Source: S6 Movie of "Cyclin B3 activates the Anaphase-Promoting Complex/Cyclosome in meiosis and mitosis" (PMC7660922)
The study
The authors use Drosophila eggs, early embryos and cultured cells to ask what Cyclin B3, a partner of the kinase Cdk1, does in meiosis and mitosis, and how it relates to the Anaphase-Promoting Complex/Cyclosome (APC/C), the ubiquitin ligase that triggers chromosome segregation.

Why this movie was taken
It is part of the description of where Cyclin B3 is during the cell cycle. It shows a live D-Mel (d.mel-2) cultured Drosophila cell expressing Cyclin B3 fused to GFP, with no RNAi treatment mentioned. There is one panel, in greyscale; brighter means more Cyclin B3-GFP. No separate marker for DNA, nuclear envelope or spindle is mentioned for this movie. Spinning-disk confocal, projection of 3 planes through the nucleus. The printed clock runs from -24 to 168 min over 97 frames, so about 2 min apart; what time 0 marks is not stated for this movie. Scale bar 10 µm.

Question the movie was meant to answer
Where in the cell is Cyclin B3-GFP, and do its location and amount change as the cell goes through division?

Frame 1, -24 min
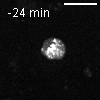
The system is a single cultured Drosophila cell preparing to divide, and the molecule being followed is Cyclin B3. Cyclins activate and direct the kinase Cdk1, which drives chromosome condensation, nuclear envelope breakdown and spindle assembly. The APC/C then marks mitotic cyclins and securin for destruction, so that sister chromatids separate and Cdk1 activity falls. In other work, Cyclin A and Cyclin B are largely cytoplasmic before mitosis in Drosophila, whereas Cyclin B3 is nuclear. This movie asks where Cyclin B3-GFP sits in a living cell, and when it is released, relocated or destroyed.

At this moment the cell most likely has an intact nucleus and is in interphase, perhaps late G2. Cyclin B3-GFP fills a sharply bounded, roughly 7 µm body, a plausible size for the nucleus of such a cell, while the surrounding cytoplasm is barely above background. That contrast implies active nuclear import and retention behind a closed envelope. Within the nucleus the cyclin is uneven, with dense clumps and granules over a weaker diffuse pool. The clumps may be cyclin bound to chromatin, or aggregates from overexpression; the dimmer sector could be the nucleolus. Without a DNA marker, neither these identities nor early chromosome condensation can be settled.

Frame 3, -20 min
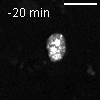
The nucleus still holds Cyclin B3 behind an effective barrier, so the cell has not yet reached envelope breakdown. Cyclin B3-GFP keeps a sharp edge and the cytoplasm stays near background, even as the nuclear outline changes over 4 min from nearly round to an oval of about 6 by 9 µm. Forces from the cytoskeleton probably turn or squeeze the nucleus, since an oval body tilting through the three imaged planes would give the same change without any real reshaping.

Inside, the cyclin-rich material shifts from one large, off-centre mass to separate dense clumps with darker gaps, over a granular pool. Chromatin beginning to condense could carry bound cyclin into such clumps, but rotation could also bring different parts into view. The dim sector shrinks, then fills with granular signal. The nucleolus could have turned away or begun to disassemble, or that sector may never have been nucleolus. No clear loss of Cyclin B3 is visible.

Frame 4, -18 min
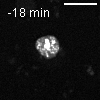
The nucleus moves and turns within the cell while keeping Cyclin B3 sealed inside, so entry into mitosis still lies ahead. In 2 min it shifts about 2.5 µm, while a faint speck elsewhere in the field stays put, which argues against stage drift. Microtubule motors or actin probably push the nucleus around, although the whole cell could have moved, since its border is unlabelled.

The nuclear outline returns from oval to nearly round, about 7 µm across, with a crisp edge and near-background cytoplasm. A quick reversal favours tumbling or elastic deformation over lasting growth. The dense Cyclin B3 pool again appears mainly as one elongated mass about 3 µm long, so the separate clumps seen at -20 min were probably a change of view rather than progressive condensation. Short rods and threads around it could be cyclin on chromatin, but without a DNA marker that remains a guess. The densest regions are saturated, so small changes in amount would be hidden.

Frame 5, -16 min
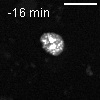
The nucleus is still closed around its Cyclin B3 and is still being pushed or rolled through the cell. It has moved roughly another 1.5–2 µm, and the surrounding cytoplasm stays near background, so envelope breakdown has not begun. One side of the nucleus has flattened and carries a shallow notch, while the opposite side stays smoothly curved. That asymmetry suggests a local push, perhaps from microtubules, a centrosome or a neighbouring organelle, though a tilted nucleus could look similar.

The dense Cyclin B3 pool now appears as two bodies about 1.5–2 µm across, split by a narrow dark gap, with a smaller clump nearby. The single mass at -18 min already had a waist, so it was probably two bodies overlapping in projection that rotation has now separated, although real splitting is possible. Dense clumps persist through these turns, which fits cyclin held on a lasting structure, such as clustered heterochromatin, or in aggregates. Steady condensation is not evident.

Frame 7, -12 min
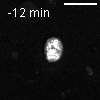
The nucleus is still sealed around its Cyclin B3 and is being deformed as it moves, with no sign of envelope breakdown. At -14 min one end is drawn into a dim, pointed tip, and by -12 min the tip and the earlier notch are gone, leaving a smooth oval of about 5.5 by 7.5 µm. Such quick recovery suggests an elastic nucleus under brief local pushes or pulls, probably from the cytoskeleton.

The two dense Cyclin B3 bodies remain recognisable through these changes, supporting two lasting structures over one mass that splits and rejoins. Bright, cyclin-rich material now fills more of a narrower nucleus, with a dimmer rim along its sides. Chromatin carrying cyclin could be compacting away from the envelope, but a turned nucleus would also stack more material in the imaged planes and show a thin edge. Saturation prevents reading this as a rise in Cyclin B3, and the cytoplasm remains near background.

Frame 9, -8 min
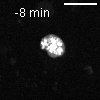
The nucleus now looks more like a prophase nucleus: its Cyclin B3 is sorting into coarse, thick clumps set in a smoother, dimmer pool. At -12 min much of the interior was granular. By -8 min the clumps are broader, with clear dark gaps between them, and an even band of weaker Cyclin B3 lies along much of the edge. Condensing chromosomes carrying bound cyclin, surrounded by soluble cyclin in the nucleoplasm, would probably look like this. The trend holds across two intervals, making condensation more plausible than before, though saturation thickens clumps and rotation could still contribute. The two dense bodies now merge into a central mass.

The envelope still holds, since the cytoplasm stays near background. One side was slightly flattened at -10 min and becomes a notch about 1 µm deep by -8 min. A centrosome and its microtubules may be pressing in, as happens before envelope breakdown in other cells, but neither is labelled here.

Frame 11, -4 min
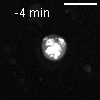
The nucleus now looks well into prophase, and it is swelling: chromosomes carrying Cyclin B3 are probably condensing and drawing together inside an enlarging nucleus, leaving wide spaces of nucleoplasm with only soluble cyclin. Its outline grows from about 44 µm² at -8 min to 53 µm² at -4 min, when it is about 7.5 by 8 µm. Continued import with water uptake could expand it, although rounding up against the imaged planes would enlarge the outline too.

Many separate clumps are still visible at -6 min. By -4 min most bound cyclin lies in one large lobed mass, with a few smaller groups near the envelope, and the surrounding pool is smooth and broad. Rotation alone would not easily remove the fine granules, so condensation gains support, but saturation merges neighbouring clumps and aggregates remain possible without a DNA marker.

The envelope still confines the soluble pool behind a sharp edge. The notch is gone by -6 min, so it is weak evidence for a centrosome preparing envelope breakdown. The nuclear signal rises slightly, with no loss of Cyclin B3.

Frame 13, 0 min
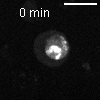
The nucleus has lost its seal: Cyclin B3 is escaping into the cytoplasm, the first clear sign of nuclear envelope breakdown and entry into prometaphase. The barrier still holds at -2 min, but by 0 min weak, even Cyclin B3-GFP fills a round cell about 11 µm across, with the nucleus pressed near one side. Time 0 therefore probably marks breakdown. Cdk1 and other mitotic kinases typically open the barrier by dismantling nuclear pores.

Mixing is incomplete, since the nuclear region, about 7 by 7.5 µm, stays brighter than the cytoplasm. Drosophila cells often keep membrane around the spindle region after pores open, which could slow escape; slow exchange or binding inside could do the same.

The nuclear pool dims in places, and the dense mass shrinks to a lobed body with a separate short rod. Condensed chromosomes may be compacting while bound cyclin is released. Spreading into a larger volume explains much of the dimming, so this is not yet evidence of destruction.

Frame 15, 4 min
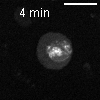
Cyclin B3 keeps draining from the nuclear region. Over 4 min the cytoplasm brightens in two steps as the nucleoplasm dims, until the two soluble pools nearly match, so the opened barrier now lets the cyclin mix through the cell. The opposite changes point mainly to redistribution, although earlier saturation means some destruction cannot be excluded.

The envelope has probably not dispersed: a thin, curved line of Cyclin B3 still traces one side of the old nuclear edge. This supports the idea of permeable membrane persisting around the forming spindle, with some cyclin attached or trapped there.

The dense mass drops largely out of saturation and resolves into small lobes, with other clumps near the nuclear edge. Such rapid loss argues against inert aggregates and fits cyclin detaching from condensed chromosomes, some of which may be spreading apart. A fine oblique streak nearby could be a chromosome arm, spindle fibre or membrane fold. No aligned metaphase plate is evident, consistent with prometaphase.

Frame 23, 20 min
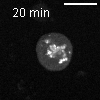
The cell is in prometaphase: compact chromosomes carrying Cyclin B3 are probably being captured and moved by spindle microtubules. The cyclin-rich material dims and looks diffuse at 6 min, then sharpens by 10–14 min into bright, discrete blocks and short rods. Continued condensation could concentrate bound cyclin, or more could bind. That recovery corrects my suggestion at 4 min of simple detachment; bound cyclin persists on what are now more convincingly chromosomes.

The outlying groups shift by micrometres, and at 18 min they appear linked to the central mass in a chain, yet by 20 min a bright rod-like group and several small pieces lie apart again. Congression is therefore incomplete, with no metaphase plate, although the view could be tilted.

The curved envelope trace fades from 6 min and is hard to find by 10 min, so that barrier has dispersed or released its cyclin. Soluble Cyclin B3 climbs by about a quarter between 6 and 20 min while the bound signal also recovers, so there is no net destruction; synthesis, or more of the material lying in the imaged planes, could add signal. Unattached chromosomes probably keep the spindle checkpoint restraining the APC/C.

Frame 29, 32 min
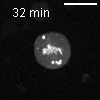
The cell is assembling a metaphase plate, but some chromosomes have not yet joined it. By 22–24 min the tangled central mass carrying Cyclin B3 has drawn into a band, and by 32 min this is about 6.5 µm long and 3 µm wide, with short rods projecting from it that look like chromosome arms. Spindle microtubules attached from opposite poles are probably balancing these chromosomes at the equator.

Bright groups remain nearly 4 µm off both faces of the band, where the spindle poles would be expected. They may be chromosomes attached to one pole only, although cyclin aggregates remain possible. A strand links one group to the band at 24 min, probably a stretched arm or overlapping chromosomes, but it is gone by 26 min and the group keeps its distance, changing shape without congressing.

Soluble Cyclin B3 keeps rising, by roughly 15% since 20 min, so no bulk destruction is visible. Misaligned chromosomes probably still sustain the checkpoint that restrains the APC/C.

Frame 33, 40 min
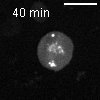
The cell is holding in prometaphase or an incomplete metaphase, while Cyclin B3 fades at the aligned chromosomes. At 34–36 min the plate is still a bright, continuous band about 7 µm long. By 38 min it dims, and by 40 min it is a ragged, patchy cluster about 5–6 µm long. Bound cyclin may be detaching, as the soluble pool does not fall and bulk destruction is not evident. However, the plate could also be tilting or drifting out of the imaged planes; one outlying body dims at 38 min and returns by 40 min, so focus does shift.

The outlying groups stay bright and never join the plate. Their contrast with the fading plate makes aggregates or unusually cyclin-rich chromatin more plausible than I allowed. The line between them swings about 25–30° while their separation stays near 8.5 µm, probably because the spindle or cell turns.

The cell lengthens slightly, to about 12 µm, but no sister sets separate toward opposite poles, so anaphase has not visibly begun.

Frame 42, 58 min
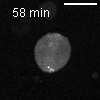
Cyclin B3 leaves the chromosomes while the cell keeps its soluble pool, which points to release rather than APC/C-driven destruction. The plate is still a patchy band at 44 min, turns diffuse by 46–48 min, is only a haze by 52 min and cannot be recognised by 54–58 min. The soluble pool meanwhile rises slightly. This steady, reciprocal change makes tilt or focus drift less likely than I allowed at 40 min. Altered phosphorylation could weaken chromatin binding, but that is a guess.

A faint, broad streak of Cyclin B3 runs across the former plate toward the outlying bodies at 52–56 min and is weaker by 58 min; it probably marks the spindle, and it places those bodies near the two poles.

The outlying bodies reach the cell edge, one is lost by 58 min and the larger breaks into small dots, so they too are losing cyclin, only later than the plate. Chromosomes stranded at the poles, cyclin gathered at the centrosomes, or dissolving aggregates would all look like this. The cell stays unfurrowed, about 11 by 12 µm; with the plate no longer marked, anaphase onset cannot be judged.

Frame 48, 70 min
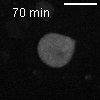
The cell remains in a long mitosis with its soluble Cyclin B3 still intact: the diffuse pool barely changes through 70 min, so there is no sign yet of the sharp loss expected if APC/C were destroying it in bulk. Slow destruction balanced by synthesis would be hidden.

The last bright Cyclin B3 dots at one cell end become smaller and dimmer by 62 min and are gone or barely visible at 64 min, leaving a diffuse, slightly brighter patch there that later fades. They probably released their cyclin or dissolved, which argues against stable aggregates, although leaving focus is possible.

At 60 min a faint wedge of Cyclin B3 lies at each end of the cell, narrowing inward, so the weak signal probably outlines the two halves of a bipolar spindle. One wedge then shifts sideways along the cortex by 66–68 min, as if the spindle turns within the cell. The outline bulges at one end around 64–66 min, then forms a corner beside this wedge by 70 min, probably through local cortical pulling or contraction. No furrow forms.

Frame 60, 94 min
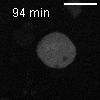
The cell is still held in mitosis about 94 min after probable envelope breakdown, and its Cyclin B3 pool is only sinking slowly. The soluble signal falls by about 16% from 70 to 94 min, with no abrupt drop. The cell outline stays near 11 by 12 µm, so dilution by growth is not a convincing cause. Limited APC/C-driven destruction or photobleaching could account for it, and it is not evidence that the APC/C has fully switched on. Unperturbed Drosophila S2 cells average about 48 min for mitosis, and strong imaging light can arrest them (PMC3080273); extra Cyclin B3, a sustained checkpoint or light damage could explain the delay.

The cortical corner persists at 74 min but is gone by 78 min, so it was a passing deformation rather than an early furrow. Faint Cyclin B3 streaks, perhaps on the spindle, fade after 78 min. The cyclin-poor zone beside them gives way by 90 min to a compact gap about 1–1.5 µm wide, probably a vacuole or other organelle excluding the cyclin. No nucleus re-forms around Cyclin B3, which argues against mitotic exit.

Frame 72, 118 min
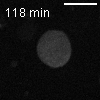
The cell is still in one round, undivided piece, and its Cyclin B3 is ebbing rather than collapsing: the signal stays nearly uniform and dims a little at each step, losing about 28% from 94 to 118 min. The cell outline shrinks only slightly over the same period, so dilution does not explain the loss. A very faint neighbouring cell keeps nearly constant brightness through 116 min, which argues against photobleaching or a fall in illumination as the whole cause, although it is too close to background to be a firm control. Slow APC/C-driven turnover outpacing synthesis therefore becomes the more likely reading, with gradual focus change still possible.

The cyclin-free gap persists, changes shape and moves from near the cortex toward the cell centre by 114 min, then is lost by 118 min. It is probably a vacuole or organelle carried out of the imaged planes. A shallow cortical dent at 106 min relaxes within minutes, so it was not a furrow. No nucleus regains Cyclin B3, giving no sign of mitotic exit.

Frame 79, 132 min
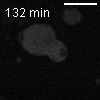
The cell abruptly leaves its long-held round shape and most likely begins a very late anaphase and cytokinesis. It stays round through 124 min, puts out a first bleb at one end at 126 min, and bulges there by 128 min. It then lengthens from about 11 to 16 µm, and by 132 min a neck roughly 5 µm wide joins a lobe about 10 µm across to one about 6 µm across. A dimmer bulge also appears at the opposite end. Elongation, blebs at both poles and a waist between them are how control cells of this line divide, where labelled chromosomes have already separated. Falling Cdk1 activity normally frees the Rho pathway to drive such contraction.

Blebbing at the start of death after prolonged mitosis remains possible, and without a chromosome marker segregation is unseen. A cyclin-poor patch about 2 µm wide near the tip of the small lobe could be a chromosome mass, or an organelle.

Cyclin B3 dims modestly but still fills both lobes, so contraction starts without an abrupt loss. In other Drosophila mitotic cells Cyclin B3 is destroyed last, later in anaphase (PMC11152073). No nucleus re-accumulates it.

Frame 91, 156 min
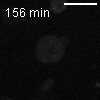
The cell has pinched in two and is most likely completing cytokinesis with strong blebbing, rather than simply fragmenting. The neck sharpens into a cleft by 134–136 min between bodies of about 80 and 50 µm² in outline, and a dark gap parts them by 142 min. A cyclin-poor patch about 1.5 µm wide lies toward the far end of one body at 134–140 min, and one is clear in the other at 142 min. In control cells, segregated chromosomes sit near these poles, but here that identity is a guess.

Unequal lobes form and are drawn back through 154 min. Control daughters of this line also put out and resorb large lobes, so the lobes do not require death, although it cannot be excluded. One body dims and leaves view by about 150 min; the other becomes a round body about 9 µm across by 156 min, near half the volume of the mitotic cell if both are spherical. A small bright body nearby drifts in from outside the field at 136–138 min and is not a piece of this cell.

Total Cyclin B3 in the imaged planes hardly changes through 140 min, then falls by 156 min. Late destruction, leakage and focus loss could each contribute, and no nucleus clearly re-accumulates it.

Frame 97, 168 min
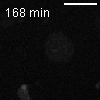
The remaining round body, probably one daughter of the late division, keeps only a trace of Cyclin B3. It extends a blunt process at 158–160 min, so its cortex can still deform, then rounds up by 164 min at about 8.5 µm across and fades almost to background. A dying cell could also look like this, but its outline stays smooth and it sheds no visible pieces of its own. The other daughter is not clearly in view.

A smaller, brighter body returns to focus at 158 min, touches the process at 160 min, separates by 162 min and drifts away. It is the same kind of small body that earlier drifted in from outside the field, so it is probably a stray cell fragment rather than part of this cell; the bright cap that protrudes from it by 164 min says nothing about this division.

Nearby bodies remain much brighter than the daughter, so bleaching alone would not easily explain its low signal. Destruction of Cyclin B3 after mitotic exit fits, but leakage or focus could contribute. No clear nucleus re-forms around the remaining cyclin, and at this level one could be missed.

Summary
Cyclin B3 directs Cdk1, so its location can influence which substrates Cdk1 acts on. From -24 to -2 min a closed nucleus holds the cyclin, with the cytoplasm near background. Its bound material coarsens and the nucleus swells from about -8 min, probably as chromosomes condense. At 0 min the envelope becomes leaky, and by 4 min soluble cyclin nearly evens out through the cell. Compact structures, most likely chromosomes, keep or regain bound cyclin through 10–36 min, and many form a plate-like band by 32 min. Some bright groups stay near the poles.

From about 34 to 54 min the plate loses its cyclin while the soluble pool rises slightly, so release explains the change better than bulk destruction. The polar dots vanish by about 64 min. From about 70 min the soluble pool sinks slowly, roughly halving by 126 min in a round, undivided cell. At 126–132 min the cell blebs at its ends, lengthens and forms a neck, and by 142 min two bodies are parted. This looks like a much delayed cytokinesis. One round body remains in view by 156 min, and it is almost dark by 168 min. No clear nuclear reassembly appears.

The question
The movie answers the question well for location. Cyclin B3-GFP is nuclear before breakdown (-24, -8 min), then spreads through the cell while staying concentrated on probable chromosomes (20 min), faintly marks the probable spindle (60 min), and later is diffuse (94 min). Chromosome identity is inferred from shape and behaviour, without a DNA marker.

Amount also changes, though less cleanly. After chromosome release the soluble level stays high to about 70 min, then falls gradually. A faint neighbour keeps most of its brightness, so bleaching is unlikely to be the whole cause. No abrupt loss accompanies the start of cleavage (132 min); the signal falls further afterwards (156, 168 min), when focus also changes. In a companion cell of the same study, Cyclin B3-GFP is high at metaphase and drops by about half around anaphase and cleavage. This cell, slow to divide, cannot give the normal timing.

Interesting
1. Cyclin B3 leaves the plate at 34–54 min without matching loss from the cytoplasm. Chromosome binding may be regulated separately from destruction, perhaps by phosphorylation. Moderate confidence in release, low in mechanism. Test: film with histone-RFP, measure exchange by FRAP, and add proteasome or kinase inhibitors.

2. The brightest groups sit near the poles, outlast the plate's signal, then vanish by about 64 min. They could be stranded chromosomes, centrosomal cyclin or reversible aggregates. Low confidence in each. Test: label DNA, centromeres and centrosomes, and compare low expression or endogenous tagging.

3. Cleavage begins about 130 min after breakdown, whereas control cells of the study divide within about 25–60 min. Excess Cyclin B3, a sustained checkpoint or light damage could cause the delay; imaging light can arrest S2 cells in mitosis (PMC3080273). High confidence in the delay, moderate in cytokinesis over death, low in cause. Test: compare many cells across expression levels and light doses, with DNA and securin reporters, checkpoint inhibition and a death marker.

